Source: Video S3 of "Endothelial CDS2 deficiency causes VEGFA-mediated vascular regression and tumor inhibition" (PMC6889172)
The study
The authors compare trunk blood vessels in living zebrafish embryos with and without CDS2, an enzyme of phosphoinositide recycling, and with normal or raised levels of the growth factor VEGFA. They also study mouse retina and implanted tumours.

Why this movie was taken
It is the wild-type reference for endothelial cell behaviour during normal vessel growth, to be set beside a film of embryos with reduced cds2 and added vegfa. The embryo is wild type and carries Tg(fli1a:ngfp), which marks endothelial nuclei in green. There is a single panel showing the trunk vasculature by confocal time-lapse in an anaesthetised, agarose-mounted embryo. The legend gives 23-42 hours post fertilization, 14 min per frame, played at 10 frames/s. Scale bar 40 µm. The movie opens with a title card; the printed clock reads 17:16:00 in the last frame and appears to be elapsed hours:minutes:seconds. White arrowheads were added by the authors.

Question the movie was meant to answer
What do individual endothelial cells do over time in the trunk vessels of a normal embryo, including whether they move, divide or die?

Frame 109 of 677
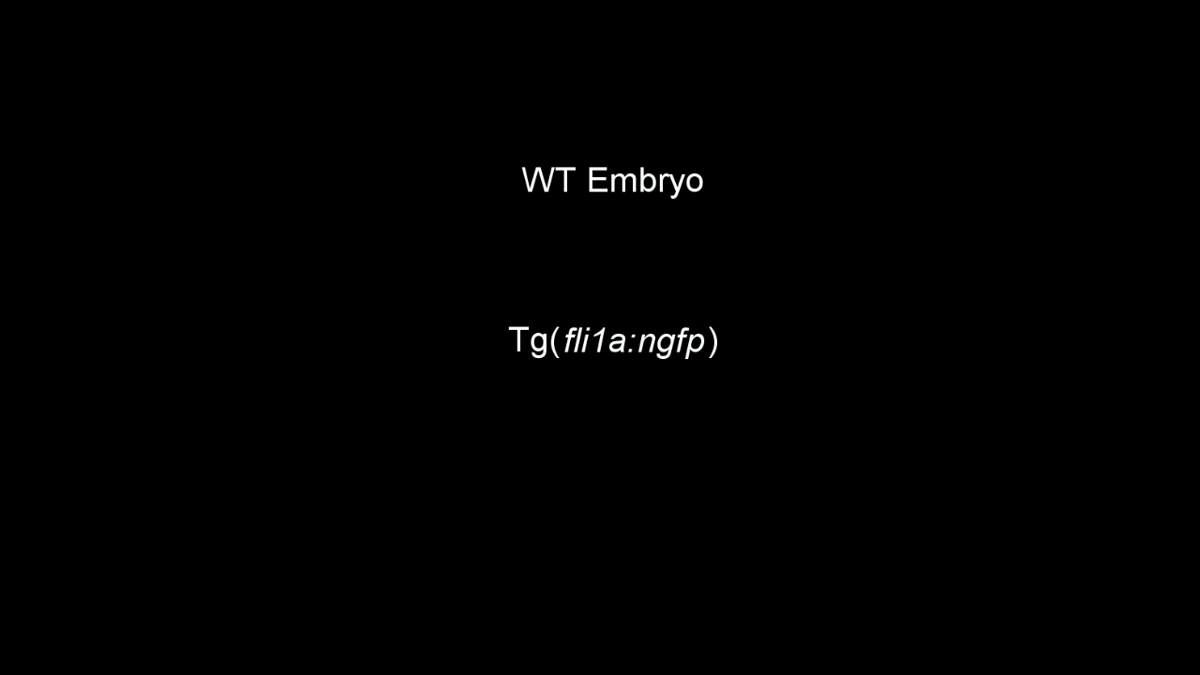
The system is the trunk vasculature of a normal zebrafish embryo, where endothelial cells build intersegmental vessels between the somites. From other work, tip cells leave the dorsal aorta at about 20-22 hours post fertilization, drawn dorsally by VEGFA from the somites. Stalk cells follow, some divide on the way, and Notch signalling limits how many cells lead. Near the dorsal neural tube the sprouts branch and join into the dorsal longitudinal anastomotic vessel; later, venous sprouts rise from the posterior cardinal vein.

Inside each cell, VEGFA acting on its receptor, mainly Kdrl in these sprouts, drives PI3K and PLCγ, both of which consume PIP2. CDS2 makes CDP-diacylglycerol, the precursor for rebuilding phosphoinositides, so it should help sustain the response. Here that recycling is intact and no VEGFA has been added, giving the baseline for migration, division and survival against which cds2 loss with extra VEGFA can be judged.

The fli1a promoter puts GFP in endothelial nuclei, so cell position, mitosis and nuclear fragmentation can be followed, but filopodia, junctions and lumens cannot. The title card confirms only the wild-type genotype and reporter; no cells are visible yet, so how far the sprouts have grown remains unknown.

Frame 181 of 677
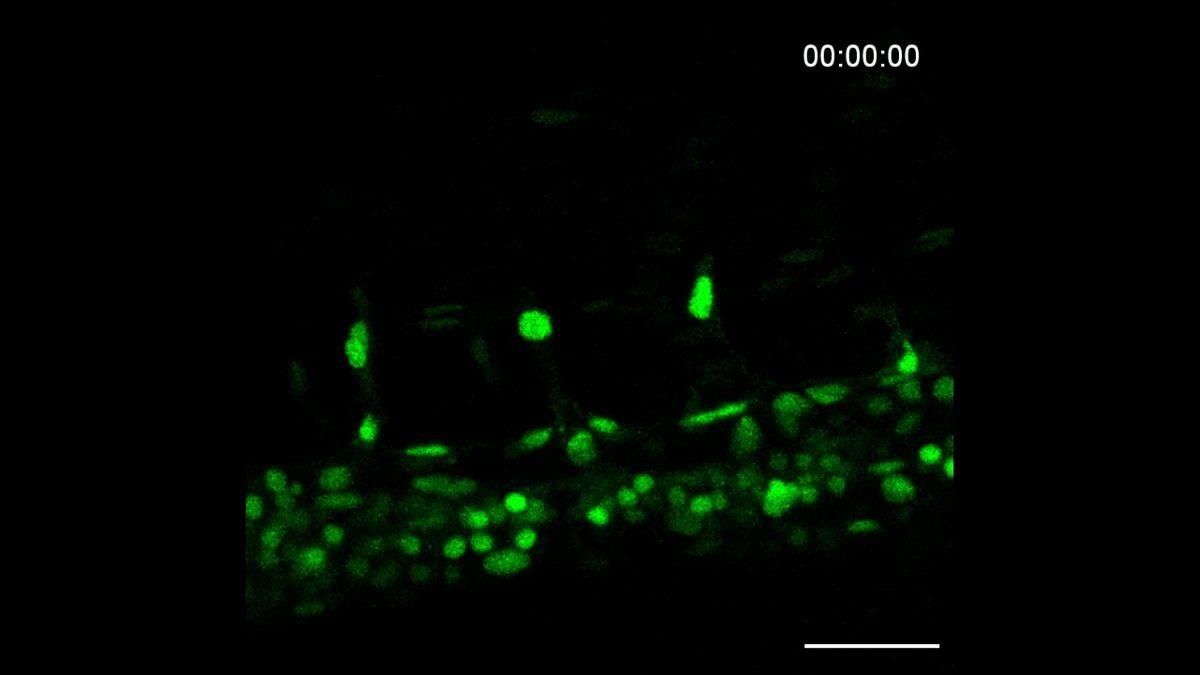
At the start of imaging, endothelial cells are in primary sprouting. Lead cells have left the dorsal aorta and are climbing between the somites, while flattened nuclei along the aortic roof mark cells still lining the parent vessel. Two sprouts have a single nucleus roughly 35 µm above the aorta, and another has a lead nucleus with a second near its base, probably a stalk cell following. A fourth nucleus has barely emerged, so neighbouring segments are out of step, as expected from the head-to-tail order of sprouting. No row of nuclei yet marks a dorsal longitudinal vessel.

Elongated lead nuclei fit cells stretched along their migration path. One is large and round, perhaps approaching mitosis, but a single time point cannot show that. Faint GFP outside the nuclei traces thin cell bodies back toward the aorta, so my earlier note was too strict: some cell shape is visible. Headward of the first two sprouts, a much dimmer nucleus sits at similar height; it may belong to the vessel on the opposite side of the trunk, seen through tissue. The crowded ventral nuclei probably include venous endothelium and fli1a-positive blood progenitors, so not all are vessel cells.

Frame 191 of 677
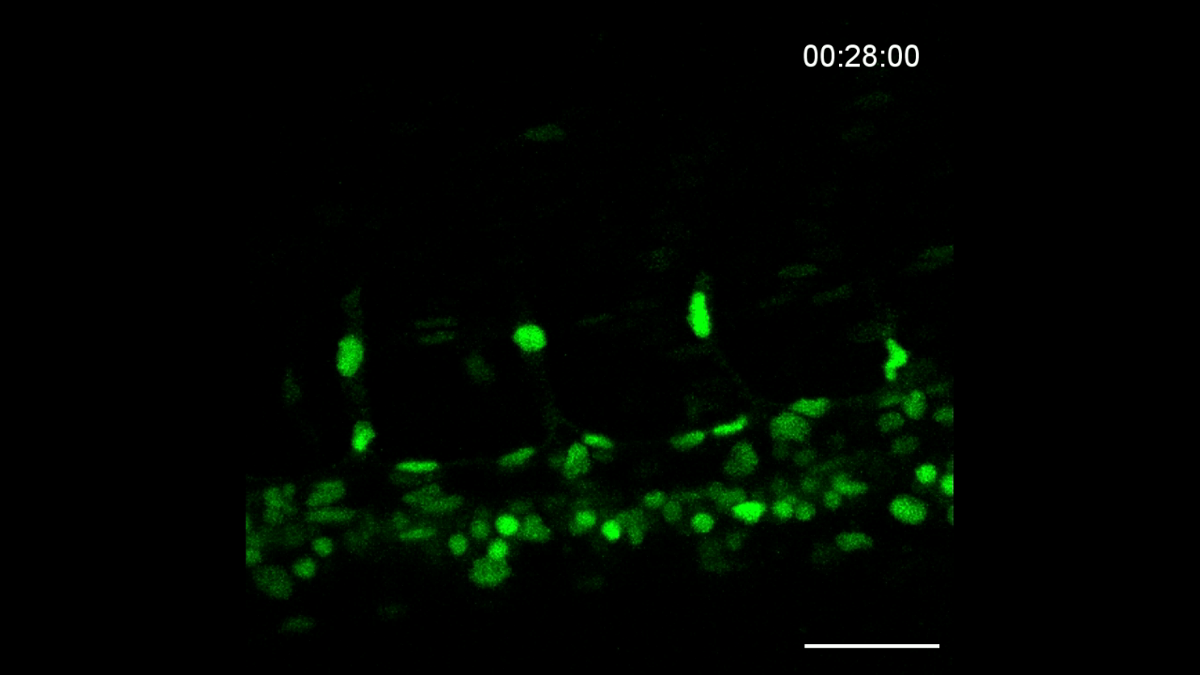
The late sprout is now leaving the aorta, while the lead cells in the two sprouts beside it hold their position. Because the whole trunk drifts ventrally, movement has to be judged against the aortic roof: the late nucleus climbs about 5 µm away from it, while the neighbouring lead nuclei gain almost nothing. The climbing nucleus goes from compact to notched, then bent and lobed, yet stays in one piece. That fits a soft nucleus being pulled through a narrow path by actomyosin better than apoptotic fragmentation.

On the aortic roof, one long nuclear profile resolves into two nuclei end to end, with only a small gap opening. This may be the end of a division, but no condensed chromosomes were caught, so two abutting nuclei sliding apart is also possible. The round lead nucleus has not divided in 28 minutes, weakening my suggestion of imminent mitosis. Ventrally, round nuclei rearrange more than the aortic ones, as expected of loosely attached blood progenitors.

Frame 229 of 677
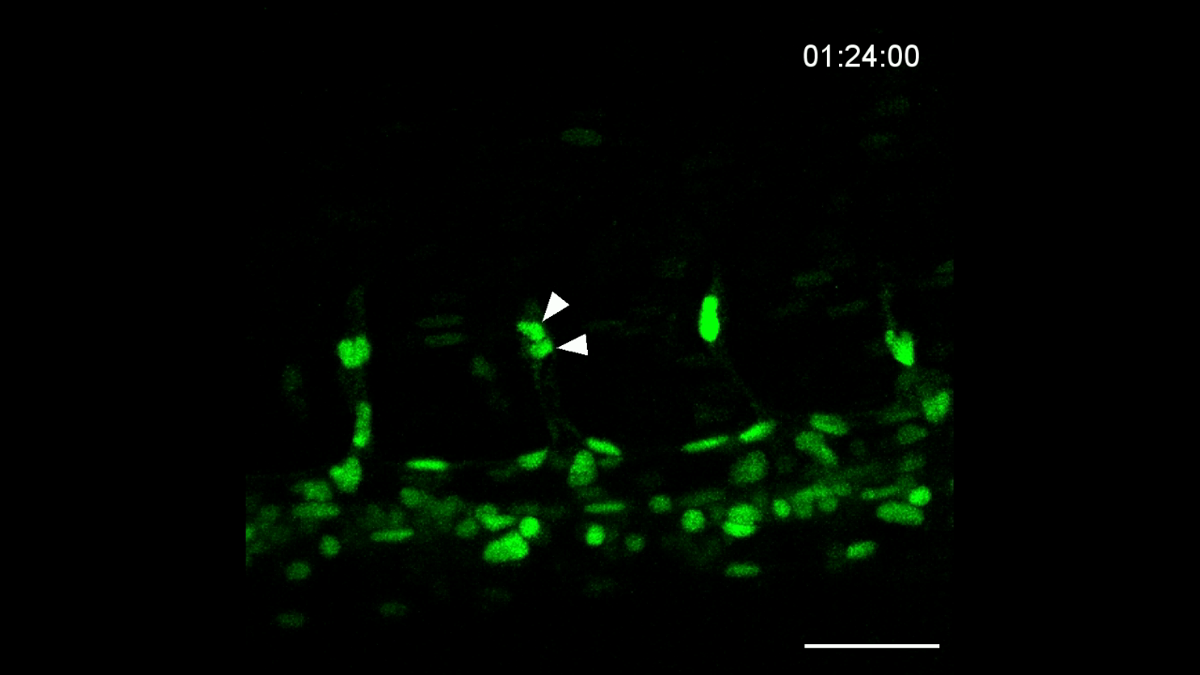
The lead cell of the second sprout divides, so its round nucleus was indeed preparing for mitosis and I discounted that too soon. Its GFP starts leaking into the cytoplasm at 42 minutes and fills the cell body by 56, as expected when the nuclear envelope breaks down and releases the reporter. Two GFP masses, one above the other along the sprout, appear at 70 minutes and brighten by 84 as re-forming envelopes import GFP again. The daughters then lie closer together, about 6 µm apart instead of 9. Throughout, the cell keeps its thin link to the aorta, so it adds a cell without dropping out of the vessel. In other work, such tip-cell divisions can give a leading and a trailing daughter.

The dim cell just headward of this sprout divides almost in step: its GFP spreads through a long faint body at 42 to 56 minutes, and two dim nuclei stand one above the other from 70. It is probably a leader on the opposite side of the trunk, though that is a guess.

In the neighbouring sprout with two nuclei, a third cell reaches the base, probably recruited from the aorta. Its lead nucleus becomes notched without releasing GFP, favouring deformation over division. No sprout nucleus fragments.

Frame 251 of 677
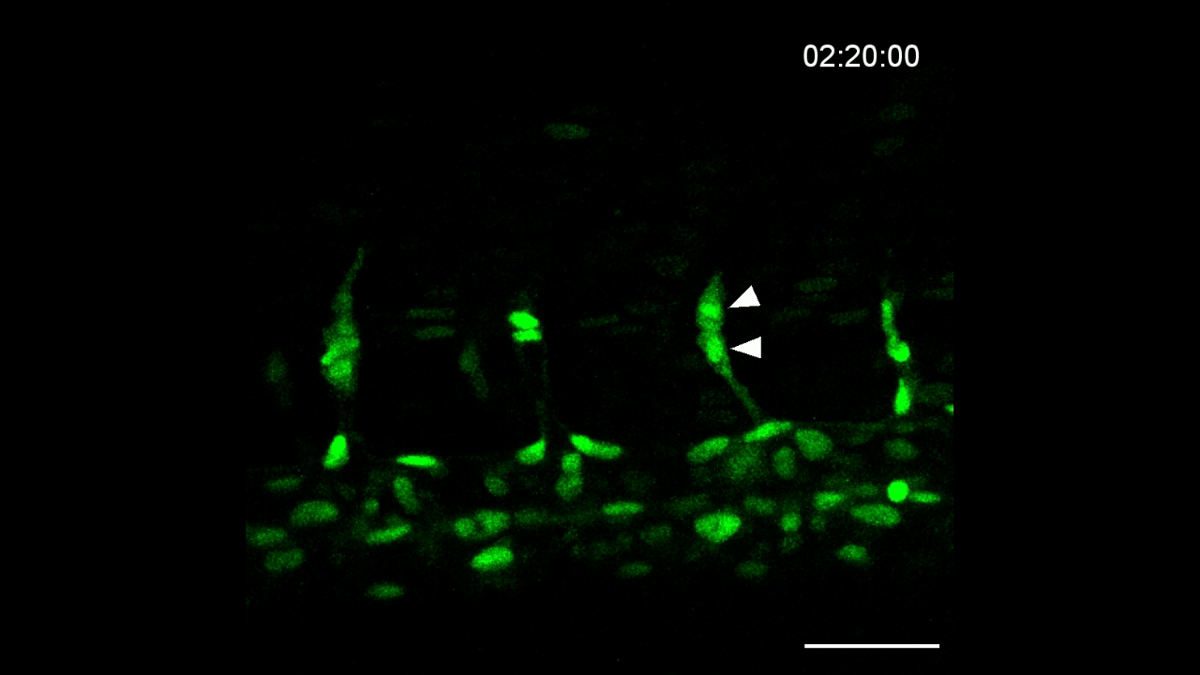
The lead cell of the third sprout now divides inside the growing vessel. Its nucleus shortens and rounds over about 28 minutes with GFP still inside, then within one 14-minute step GFP floods the cell body and two masses lie about 11 µm apart along the sprout. Nuclear envelope breakdown and chromosome separation are therefore fast, and the cell's GFP-filled process still reaches the aorta.

Migration continues alongside. In the first sprout the trailing nucleus climbs roughly 17 µm in 42 minutes to meet the lead nucleus. The lead nucleus loses its notch and rounds, then its outline is lost as GFP spreads through the cell body and into the long dorsal process, while a rounded nucleus persists below. The lead cell, which owns that process, has therefore probably entered mitosis, so its earlier notch did not mean deformation alone. The late sprout gains a second cell from its base, while its lead nucleus stretches dorsally without visibly releasing GFP.

The second sprout's daughters brighten, consistent with nuclear re-import, but remain stacked. No sprout cell visibly dies.

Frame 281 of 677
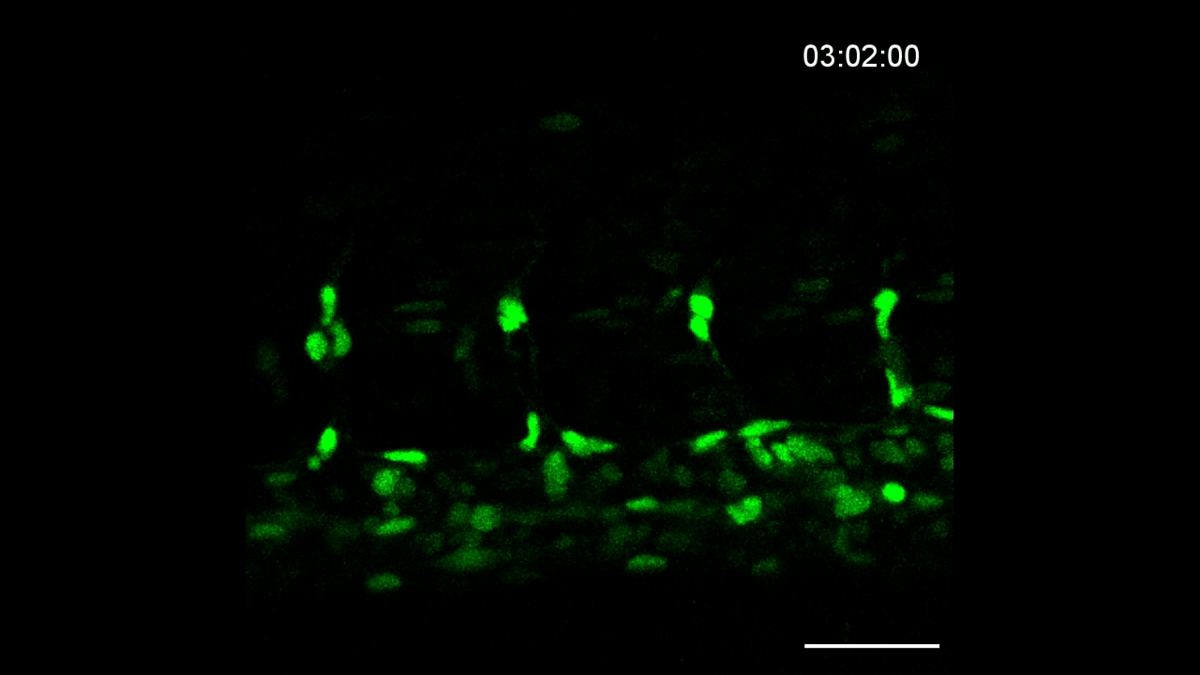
Division in the first sprout is now confirmed. The GFP that had spread through the cell body is back in nuclei within 28 minutes, and the upper pair has become three, one leading and two side by side about 12 µm behind. The old lead cell is the likely parent, because its dorsal process was the one that filled with GFP; the leading nucleus and one of the pair would then be its daughters. In the third sprout the arrowed daughters brighten and close from about 11 to 7 µm apart, as in the second sprout. This probably reflects relaxation of the spindle-driven separation as the cell body re-extends.

The dividing sprouts gain cells but little height, and thin strands still link them to the aorta. At the second sprout's base, an aortic-roof nucleus turns upright and rises into the sprout, probably as a new stalk cell. The fourth sprout's lead nucleus shifts its bulk from its rear to its dorsal end without releasing GFP, so it is squeezing forward, not dividing.

No sprout cell clearly dies; a small body below the first sprout's base nucleus could be a nuclear lobe, a fragment or a separate cell.

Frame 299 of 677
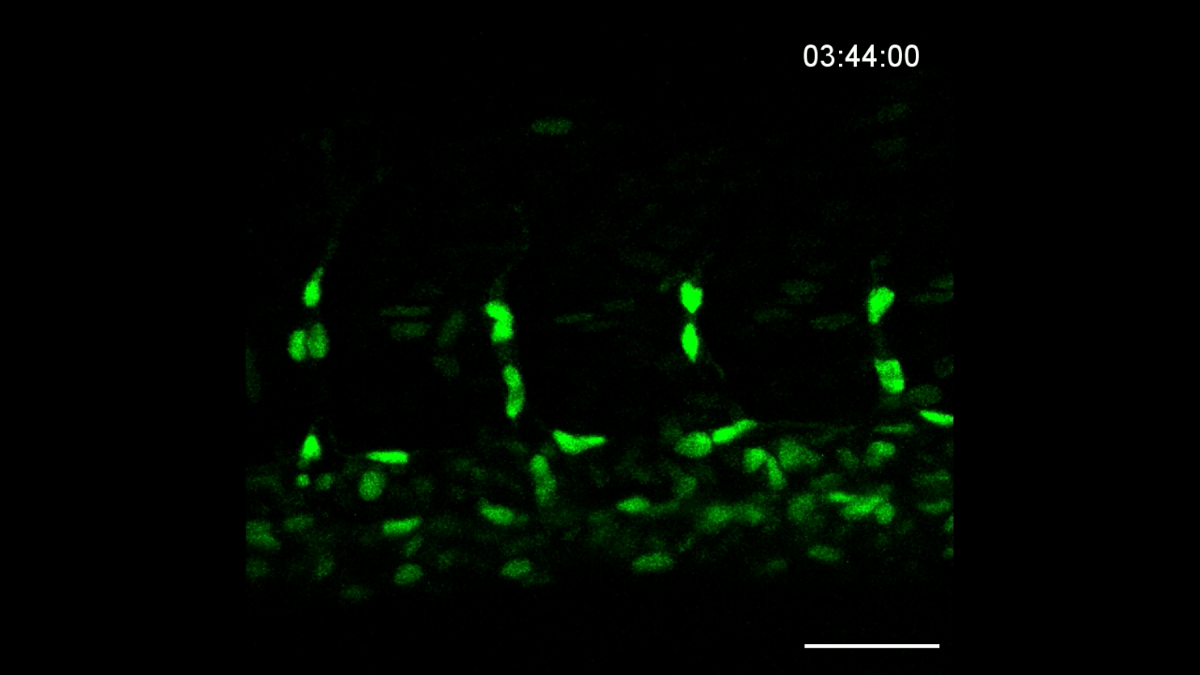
The sprouts now lengthen and spread out the cells they gained, with no new division apparent. At the second sprout, the recruited aortic cell commits to the vessel: its nucleus stretches and climbs about 9 µm in the first 14 minutes, then only about 3 µm over the next 28. It probably slows as it nears the daughters ahead, perhaps because they limit its path.

In the third sprout the daughters, which had closed to about 7 µm, separate to roughly 13 µm, the rear nucleus drawn into a spindle shape. This is probably tension along the vessel, so the earlier closeness was temporary. The first sprout's lead nucleus pulls ahead of its paired followers, and its GFP-filled process reaches much farther dorsally, showing that the cell's front advances well ahead of its nucleus.

In the fourth sprout, the lead nucleus draws in its trailing end while the follower rises about 4 µm and becomes blockier. The small body below the first sprout's base nucleus is now clearly separate, but its identity remains uncertain.

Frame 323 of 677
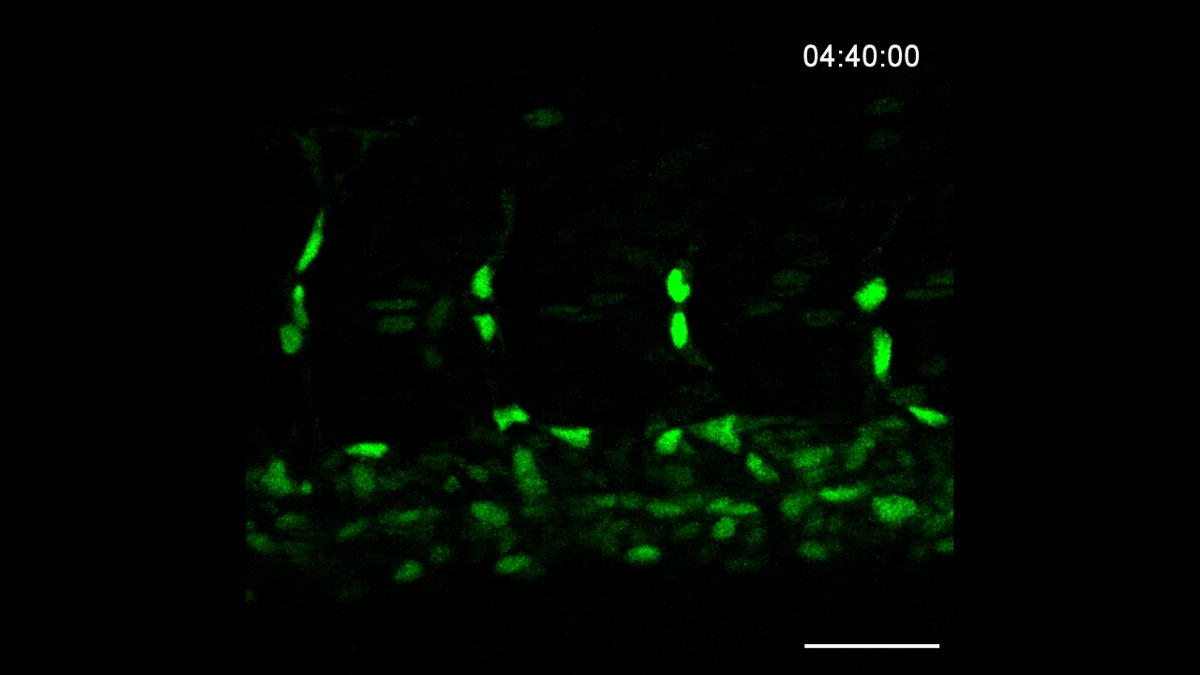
The first sprout has reached the dorsal trunk and begins to form its part of the dorsal longitudinal vessel: its lead cell's GFP-filled process forks into two arms running toward the head and tail. The nucleus stretches and follows by about 11 µm, while the paired followers shift from side by side to single file, lengthening the vessel without division.

Commitment to a sprout is reversible. The second sprout's recruited cell drops about 9 µm back to the aortic roof, its nucleus turning sideways, so I was wrong that it had committed. The first sprout's base nucleus likewise retreats about 11 µm. Losing the competition for a place behind the leaders, or recoil as the vessel stretches, could explain this; thin strands still span the gaps.

Beneath the third sprout, an aortic cell's nucleus shortens, then its GFP fills a triangular cell body within 14 minutes, probably marking mitotic entry. The third sprout's daughters stay about 13 µm apart. No cell visibly dies.

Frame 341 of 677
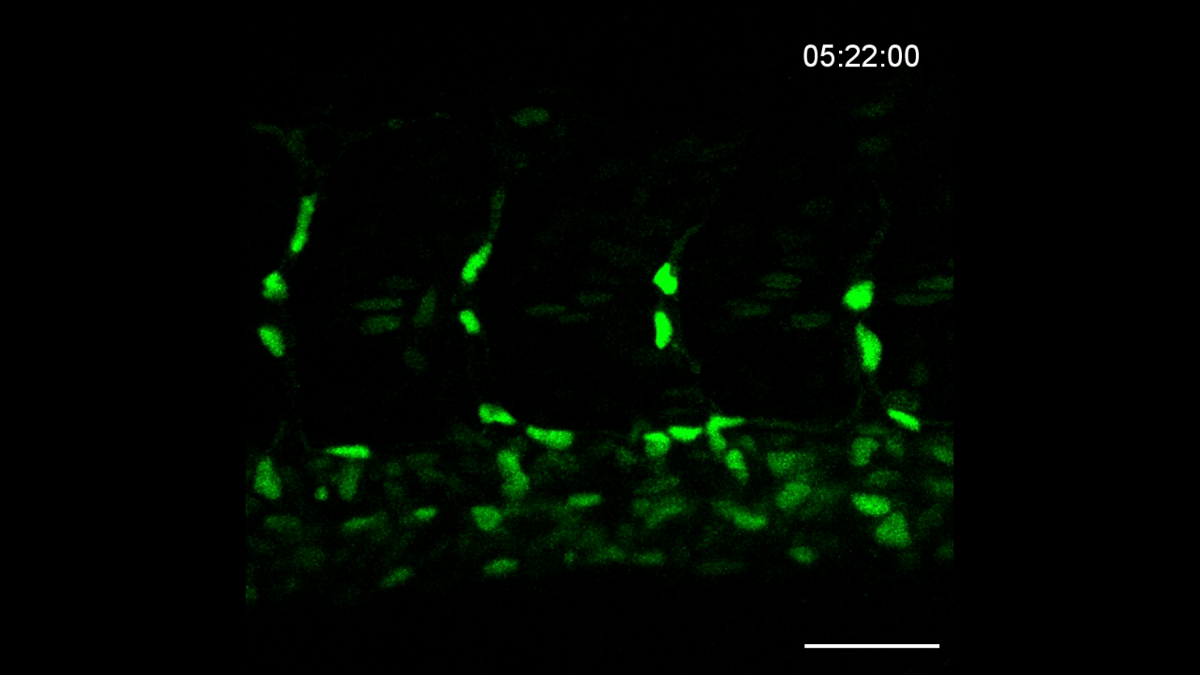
The aortic cell beneath the third sprout completes the division I suspected, adding a cell to the parent vessel. Its diffuse GFP concentrates into two masses along the aortic roof, about 10 µm apart by 05:08, and both brighten as re-forming nuclei probably re-import the reporter. The pair lies along the aorta, just as the sprout daughters lay along their sprouts, so division tends to follow the vessel's long axis. One daughter bends around the foot of the third sprout's strand, but has not climbed it.

The two most advanced sprouts lengthen by migration. In the first, the dorsal arms extend roughly 10 µm each way, while the middle nucleus climbs about 6 µm, leaving its paired follower behind. In the second, the lead daughter stretches and climbs about 5 µm, widening the gap to its sister. Its former recruit flattens on the aortic roof, supporting the retreat. The fourth sprout barely advances, and no endothelial nucleus visibly fragments.

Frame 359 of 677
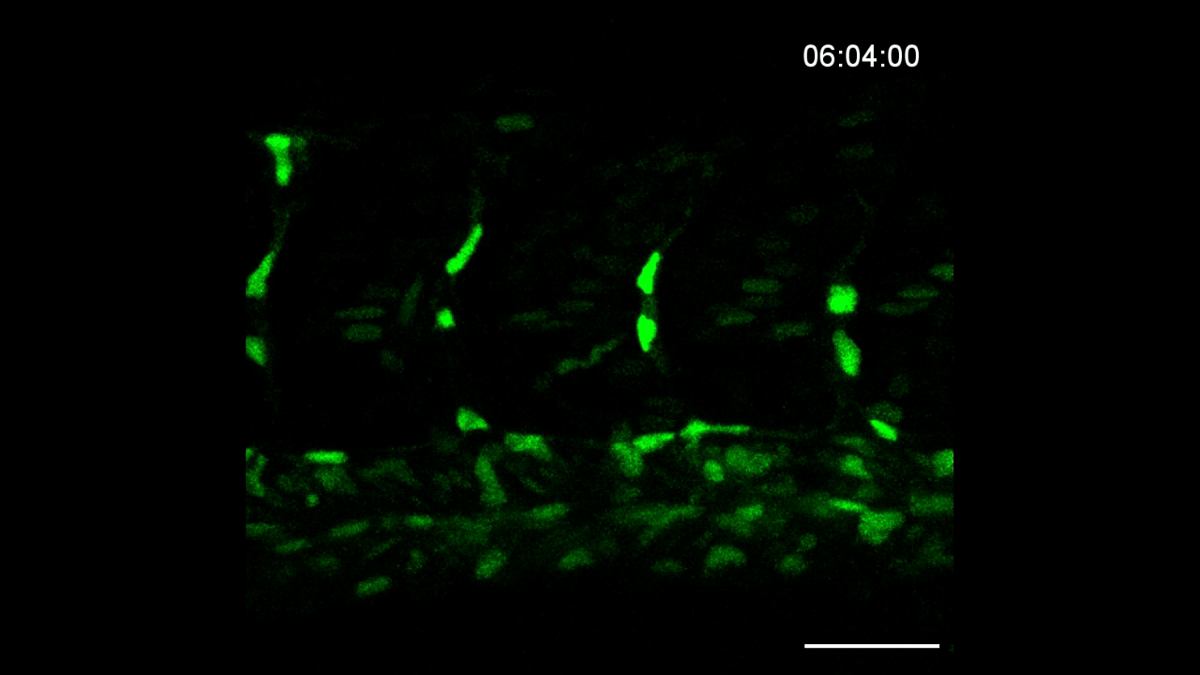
The first sprout's lead cell moves its nucleus up to the dorsal fork. Relative to the aorta the nucleus climbs roughly 20 µm in 42 minutes, is lobed on the way, then forms a T reaching into the arms. This fits a nucleus squeezing into a branch point; GFP briefly lies above it, so division is not excluded. The next cell's nucleus stretches dorsally behind it.

The third sprout's lead nucleus elongates and springs forward about 6 µm in the first 14 minutes, then partly settles back, so its advance comes in bursts. The second sprout's leader climbs more steadily; the fourth barely moves.

The aortic daughter near the third sprout's foot flattens to about 19 µm along the roof, so it is staying in the parent vessel for now. Between the second and third sprouts, a faintly labelled wavy cell appears within 28 minutes, probably a wandering myeloid cell rather than endothelium. No sprout nucleus clearly fragments.

